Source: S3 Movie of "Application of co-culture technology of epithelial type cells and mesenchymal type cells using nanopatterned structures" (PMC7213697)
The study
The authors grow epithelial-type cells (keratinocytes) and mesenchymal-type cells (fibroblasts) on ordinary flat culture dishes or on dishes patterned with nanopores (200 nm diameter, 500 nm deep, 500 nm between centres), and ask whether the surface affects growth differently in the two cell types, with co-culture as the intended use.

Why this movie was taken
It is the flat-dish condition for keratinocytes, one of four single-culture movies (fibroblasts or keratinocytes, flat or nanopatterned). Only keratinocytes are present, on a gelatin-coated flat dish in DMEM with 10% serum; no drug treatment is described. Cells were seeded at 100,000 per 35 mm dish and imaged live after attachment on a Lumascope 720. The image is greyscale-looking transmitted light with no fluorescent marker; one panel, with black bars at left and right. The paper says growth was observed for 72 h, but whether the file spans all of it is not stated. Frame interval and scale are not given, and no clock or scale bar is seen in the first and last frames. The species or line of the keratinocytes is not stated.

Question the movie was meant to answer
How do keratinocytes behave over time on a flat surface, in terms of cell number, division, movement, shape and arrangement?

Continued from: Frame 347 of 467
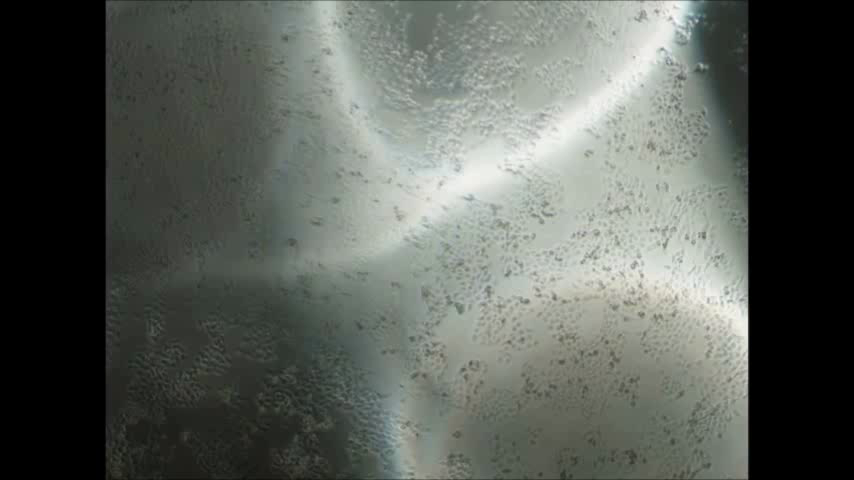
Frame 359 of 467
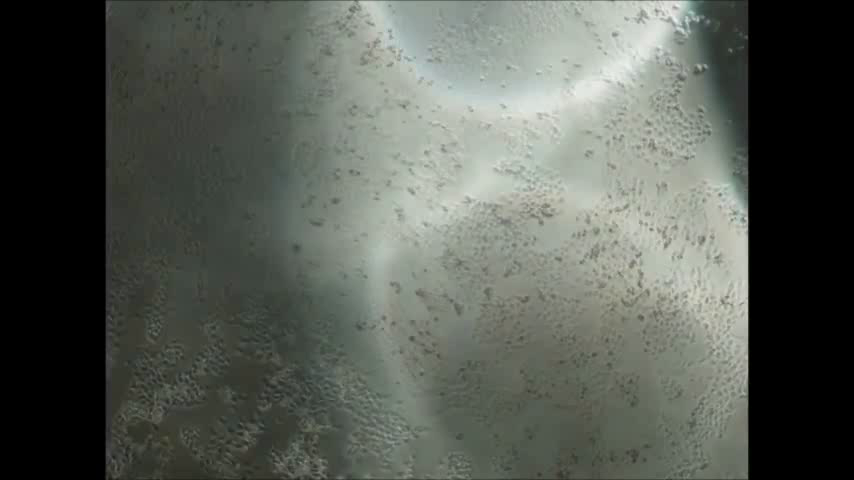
The keratinocytes keep their arrangement while the light moves across them. A lobed island of small, packed cells at upper right, the patch just right of centre and a small cluster at the bottom edge all hold their places throughout, so adhesion and cell–cell cohesion persist with no clear migration or contraction. The bright arcs drift gradually, probably as condensation droplets grow or merge.

At lower left, clearer light shows a branching network of cobblestone strands and patches, becoming a broader sheet toward the centre. Smooth gaps remain, which are probably bare gelatin, though very flat cells could look the same. This fits islands linked by the earlier merging but still short of confluence there.

At upper centre, cells that looked densely packed fade into scattered dark or bright dots as the arc passes, too closely tied to the light to be read as detachment. I therefore gave too much weight to the round, dark cells as a distinct population: some may be ordinary sheet cells seen under different light. No division can be followed.

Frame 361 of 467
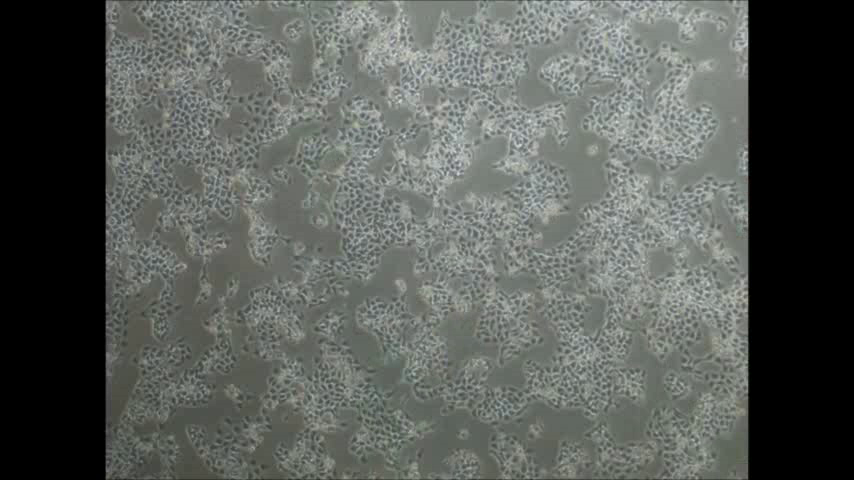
The keratinocytes have built a branching, nearly continuous cobblestone epithelium, and sudden clearing of the view, probably with the condensation gone, reveals it rather than creating it. The lobed island at upper right, the strands at lower left and the small cluster at the bottom edge keep their arrangement across the step; the lower-left strands match closely cell group for cell group, so adhesion held and little time is likely to be missing.

Cells and their bright rims now cover roughly 70% of the field, against about a third at the start. Joining islands adds no cell area, and spreading should enlarge cells, yet area per cell is unchanged and a rough count gives two to three times as many cells. Division therefore probably supplied most of the gain, although migration into the field is possible and no mitosis is visible here. Smooth, sharply bounded gaps confirm that bare gelatin remains, and some edges still taper into protrusions.

Only a few isolated round, bright cells remain, while areas of dark dots prove to be mostly ordinary sheet, so I was wrong to suggest a large population of dying or loosely attached cells.

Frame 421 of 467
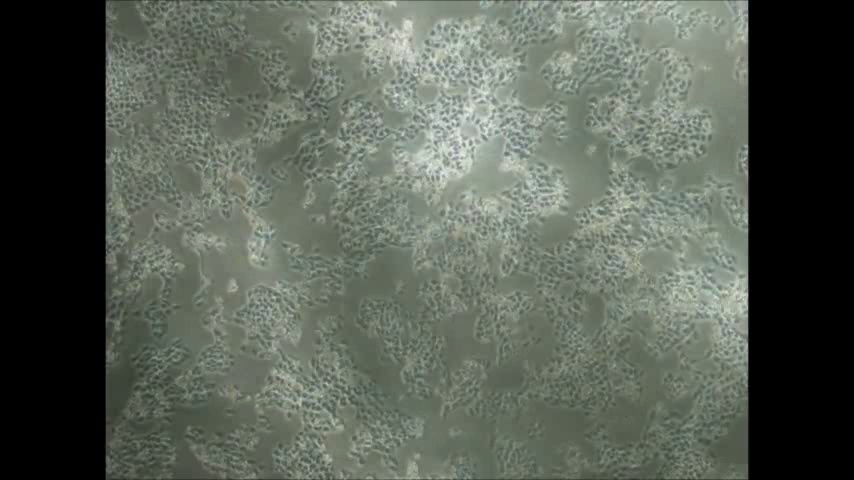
The keratinocytes are remodelling the margins of an already joined sheet, with no clear gain in cover or rough cell number. Over equal numbers of frames the arrangement now changes much less than in the island stage. Crowding and wider junctional contact may be slowing the cells, but a shorter frame interval in this part would look the same.

Left of centre, scattered cells and small groups below the large bare area gradually form a thicker bridge of elongated cells toward the central sheet. Edge cells are probably pulling on the gelatin while junctions hold them in line. Just below and to the left, an irregular island draws into a rounder, smoother-edged one, fitting actomyosin tension along its rim.

Small gaps within the central sheet change outline, and one notch appears to narrow, while the wedge-shaped opening near upper centre and the larger bare areas persist. The lobed island at upper right also stays largely in place. Local packing and migration may therefore reshape the layer without quickly filling it, so confluence is still not reached. Gradually returning haze blurs the lower centre, so fading cells there need not have detached. No division can be followed.

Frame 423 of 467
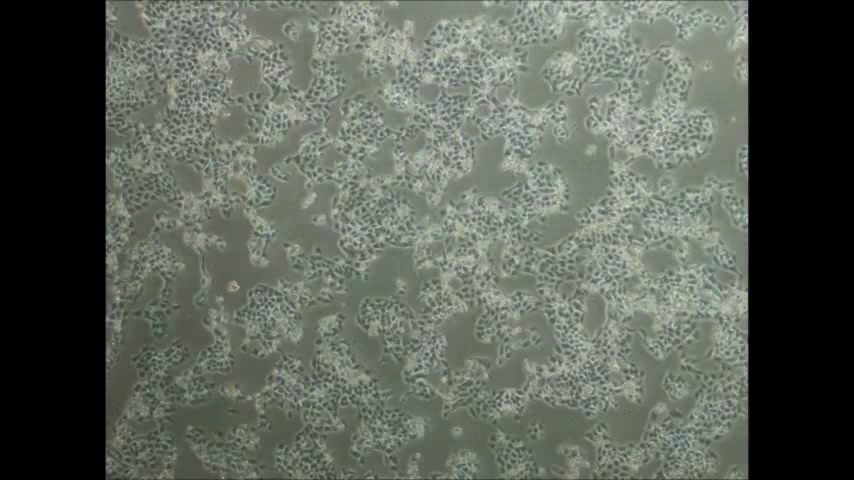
The keratinocytes keep their branching epithelium, and one abrupt clearing of the view, probably the loss of condensation, shows how it is built. The lobed island at upper right, the wedge-shaped opening and an isolated round cell at left stay in register, so adhesion held. Small outline differences suggest that some time may be missing: a little cell group left of the central sheet, tethered to the island above it before the step, now looks separate, perhaps because traction broke a weak link.

Across the lower centre and right, the cells that had faded are still present as packed cobblestone, confirming that haze hid them rather than that they detached. Bare gelatin with smooth borders still separates the lobes. The left part of the central sheet, which looked streaky, proves polygonal with a rounded rim, and the bridge below it also looks less stretched, so I probably overstated the elongation there. Scattered round, bright cells remain, but none can be followed through division.

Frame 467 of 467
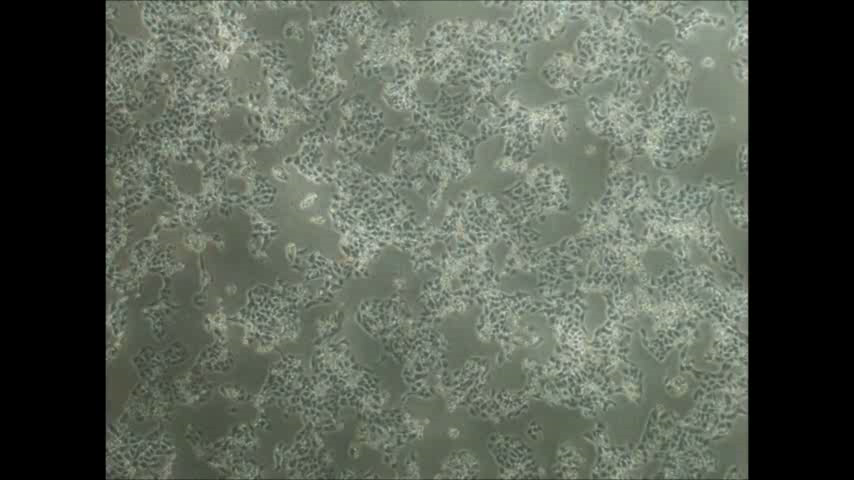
The keratinocytes are still closing small gaps by local advance and contact, but the layer as a whole gains no clear cover and stays short of confluence. Left of the centre, the rounded edge of the central sheet and the lobe above it fill the notch between them in the first part of the interval, giving a nearly continuous margin that then persists. Edge cells probably crawled into the notch and joined through new junctions. Just below, a bright, elongated cell or small group separates from the tip of the neighbouring bridge late on, so weak attachments are still being lost.

The wedge-shaped opening, other larger gaps and lobed island at upper right largely persist. Shading at lower left limits judgement of cover there.

Over the movie, sparse islands have become a branching sheet of small, cohesive cells, with junctions preserved despite constant rearrangement. A rough count rises two- to threefold by frame 361, at unchanged area per cell, and does not rise further to the end. Division probably supplied most of the new cells, as isolated islands gained cells without visible mergers, but cleavage was not resolved and the unknown frame interval rules out a growth rate. Comparison with the nanopore dish is needed to judge any surface effect.

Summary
Keratinocytes grip the gelatin through integrins and each other through cadherin junctions and desmosomes, so they advance as cohesive islands whose outlines probably reflect a balance of edge protrusion against actomyosin tension. Real times are unknown, so I give frames.

At frame 1, small cobblestone islands and single cells sit on mostly bare gelatin. Through about frame 125, islands merge by migration and contact, narrow cell strands link them into a network, and isolated islands gain cells, probably by division. From about 127 to 284 the network is rewired: narrow bridges stretch and part, islands round up or spread again, and broader sheets gradually form. The dish is shifted several times (127, 131, 161, 173, 197), but the pattern changes little across each step, so no long gap is evident. From about 293 to 360, changing light, probably from condensation, obscures most behaviour, although cells and islands that can be followed hold their places. At 361 the view clears on a branching sheet of small, packed cells. To 467 the sheet changes slowly: some small notches close, larger gaps persist and the layer is not confluent.

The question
The movie answers much of it. Arrangement and shape are clear: keratinocytes on the flat dish stay polygonal and cohesive, and go from separate islands (frame 1) through linked islands (125–143) and broader sheets (241) to a branching, incomplete epithelium (361–467). Movement is also clear, as merging, bridging, splitting and compaction of groups (8–284), with few cells travelling alone. Cell number rises: a rough count gives two to three times as many cells at 361 as at the start, cover including cell rims goes from about a third to about 70%, and area per cell does not change. Division is supported indirectly: an isolated island goes from about five or six cells to about eight (9–65) after part of it rounds up and turns bright, and a round cell becomes two-lobed before joining an island (about 65–80). Cleavage itself is not resolved, and the unknown frame interval rules out a growth rate. The nanopore movie of these cells also goes from islands to an incomplete cobblestone sheet; without frame intervals, the two cannot be compared for speed.

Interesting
1. Narrow bridges often part while broader contacts tend to last, though some of those fail too (143–284). Contact width may set whether junctions withstand traction. Confidence: moderate. Test: traction force microscopy with labelled E-cadherin, with and without myosin inhibition or lowered calcium.

2. Compaction is reversible: the central island contracts by 143, then fans out by 153 and fills in again by 241. Contractility may fluctuate across an island, perhaps through Rho or through ERK, whose activity pulses in growing keratinocyte colonies (PMC7395546), although dish disturbance could contribute. Confidence: high for the shape changes, low for the cause. Test: live ERK and RhoA reporters in undisturbed, humidity-controlled imaging.

3. From 361 to 467 cell number and cover stop rising, rearrangement per frame is much smaller than before, and larger gaps such as the wedge-shaped opening persist. Tension at E-cadherin contacts in the crowded sheet may hold back division, as in confluent keratinocytes (PMC5390311), and tension along smooth rims may oppose crawling; a shorter frame interval, and too little elapsed time, could also explain it. Confidence: high for the pattern, low for the cause. Test: time-stamped imaging with EdU labelling, YAP staining and myosin inhibition.

